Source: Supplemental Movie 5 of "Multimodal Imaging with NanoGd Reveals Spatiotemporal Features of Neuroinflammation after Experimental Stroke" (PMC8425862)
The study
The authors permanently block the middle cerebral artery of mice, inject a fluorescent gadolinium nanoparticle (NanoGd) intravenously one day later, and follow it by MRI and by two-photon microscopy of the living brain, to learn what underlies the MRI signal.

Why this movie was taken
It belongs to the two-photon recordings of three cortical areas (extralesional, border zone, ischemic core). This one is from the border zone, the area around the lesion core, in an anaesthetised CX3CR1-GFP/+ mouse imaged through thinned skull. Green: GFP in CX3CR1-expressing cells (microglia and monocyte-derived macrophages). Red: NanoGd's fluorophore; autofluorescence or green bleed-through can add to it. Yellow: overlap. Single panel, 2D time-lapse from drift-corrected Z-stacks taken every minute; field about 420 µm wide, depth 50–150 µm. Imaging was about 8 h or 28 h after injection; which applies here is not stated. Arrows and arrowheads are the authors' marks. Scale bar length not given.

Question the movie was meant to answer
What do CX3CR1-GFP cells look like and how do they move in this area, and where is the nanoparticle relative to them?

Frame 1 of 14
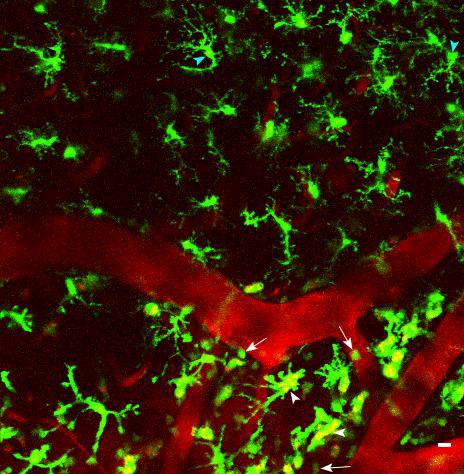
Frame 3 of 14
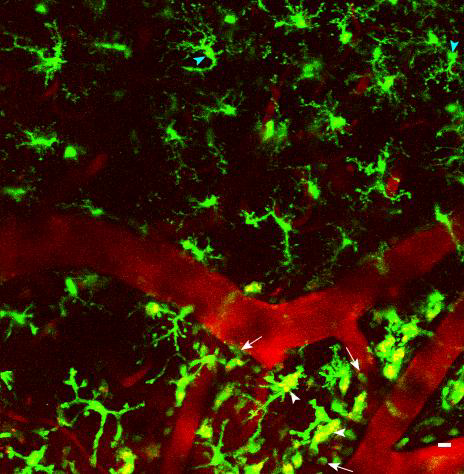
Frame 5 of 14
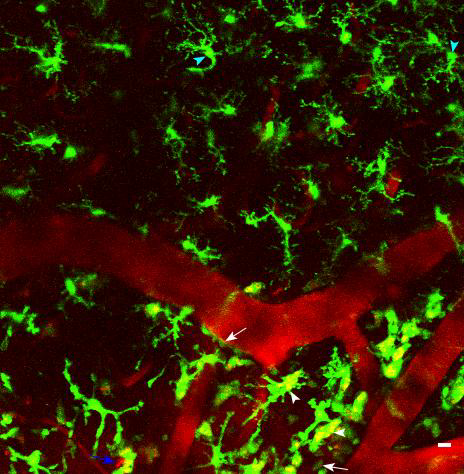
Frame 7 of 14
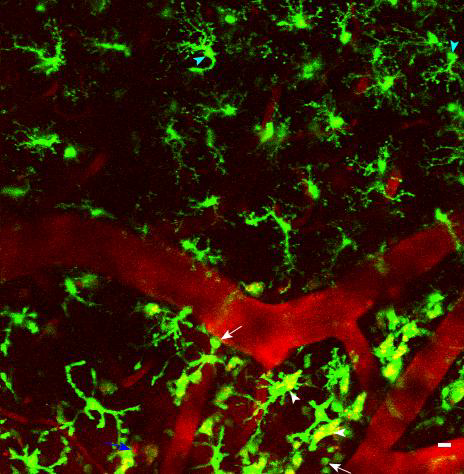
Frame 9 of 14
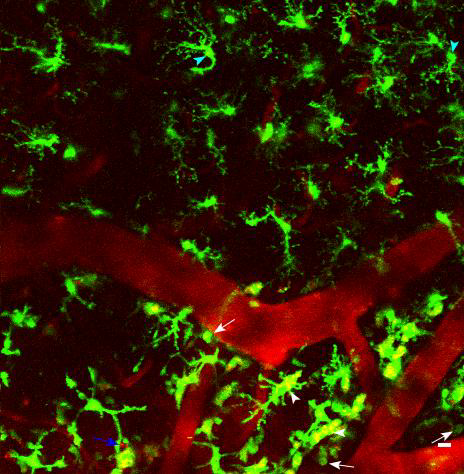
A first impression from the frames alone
Two different arms of one microglia reach the same tissue spot from opposite sides, several minutes apart. In the close-ups the cell's left upper arm ends near one position in frame 1 and hooks into it again in frame 7. It then beads and shortens to a bulb by frames 11-12. A different arm from the right of the body grows and hooks back so that its tip ends within roughly 5-10 µm of that spot in frames 13-14. The notes called this hook target-less. Return of a second arm suggests a lasting local cue (a purine source, a stressed cell or a synaptic site) or a cell-wide rule that re-covers vacated territory. One cell and one event, so coincidence is possible.

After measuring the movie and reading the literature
Two microglia arms use one line, opposite ways
Near a stroke, one arm of a single immune cell crept along a short line in the brain and withdrew, and about five minutes later another arm of that cell crept along much of the same line from the opposite end; whether a hidden structure guided both is untested.

What is missing comes first: depth and the tissue around the cell cannot be seen in these 2D files, so the cause is untested; two blind chance tests of the event were not significant (p = 0.06 and 0.12-0.14).

Microglia explore tissue by growing and withdrawing arms. In one thick-armed cell on the lesion side of the border zone, the upper-left arm turns sharply and, in frames 6-7, runs rightward along a line of about 20 px. It withdraws, and the middle of the line is nearly empty in frames 8-11. A second arm, from the top of the same soma, then bends and runs leftward along the line in frames 11-14. The two paths agree within a pixel over 12-14 of 21 columns and differ by 2.1-3.4 px at the left end. Drift and repeated frames do not explain it. The observation is confirmed, with two corrections: the second arm does not come from the right of the body, and a line is shared, not a spot.

A point attractant should stop both tips at one place, yet they finish at opposite ends. A rule to re-cover vacated ground should act elsewhere too, yet most vacated ground stays empty. A fixed unlabelled structure would fit, but I infer it; no perfused vessel is visible there.

I searched all six movies for lines that fill, empty and refill. Of 18 sites, 2 show a second arm by eye: this one and one in Movie 6, where an arm apparently from another cell takes over part of a diagonal. Shifting the late frames at random gave no hit as strong as this event in 60 trials (p about 0.02, with the frame split chosen knowing the event); the Movie 6 case was matched or exceeded in 3 of 60 (p about 0.07). The number of refilled lines in Movie 5 was not raised, 2 against 1.35. Movies 1-4 are shorter and gave no clear case. Coincidence therefore remains a serious rival, at about 30%.

The source paper reports density, shape and particle uptake, not arm dynamics, and the two-photon images viewed do not show this event. The nearest paper opened is PMC5237828, where processes converge on a focal point; left as new is use of one line in turn, from opposite ends. A limited search found no such report. The decisive test is 3D tracing with neurites, vessel walls and matrix labelled, counting reuse of vacated paths across many cells.

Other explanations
(a) Coincidence of wandering arms, about 30%. FOR: one event; blind p values above 0.05; nearly all other refilled lines are ordinary. AGAINST: matched bends and sub-pixel middle section; strongest hit exceeds all 60 shifted controls.
(b) A lasting point cue (purine, stressed cell, synapse), about 12%. FOR: part of the line is also occupied in frames 1-2. AGAINST: each tip passes along the line and the tips finish at opposite ends.
(c) A cell-wide rule that re-covers vacated ground, about 5%. AGAINST: most vacated ground, such as the old downward arm, stays empty.
(d) Arms at different depths overlapping only in projection, about 5%. Similar width and, partly, brightness cannot settle this.
(e) A trail left by arm 1, about 3%. Untested.

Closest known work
Nearest: PMC5237828 (opened), microglial process convergence: processes of one to four nearby microglia converge on a focal point on axons or dendrites, also in vivo. Same: several arms drawn to one place. Left as new: one line used in turn, from opposite ends, by two arms of one cell.
PMC12782555 (opened): successive reactive cells visit one neuron in prion-infected slices. Same: return to one target in diseased tissue. Differs: whole cells, hours.
PMC9946443 (opened): hippocampal spine contacts 5.3 per hour under anaesthesia, 7.3 awake. Same: repeat contact is ordinary. Differs: passages read do not trace paths.
PMC5783715 (abstract only): surveillance and targeted motility are mechanistically distinct.

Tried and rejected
Drift and duplicate frames: excluded. Perfused vessel under the track: none visible. Pixel recovery test: 0.33 against 0.19 on the lower side, but same-arm regrowth counts and controls land in open ground, so not used as support; this event was not significant. Oriented segments: 0.19 against 0.08 in lower Movie 5, 1 of 14 segments with p<0.05; Movie 6 0.16 against 0.03, 3 of 16; Movies 1-4 gave few segments, and Movie 3's one strong hit is a fixed process fading and returning. Line detector: 19 clusters at 18 sites (5 in Movie 5, 11 in Movie 6, 2 in Movie 4), all viewed. By eye, unblinded, 2 of 18 show a second arm, 15 are same-arm regrowth, dim flicker or crowding, and 1 (Movie 4) is unclear. Movie 6 had 7 refilled clusters against 1.7 expected, but same-arm regrowth contributes. Whether Movies 5 and 6 show the same tissue spot on D1 and D2 is not established (vessel r = 0.58).

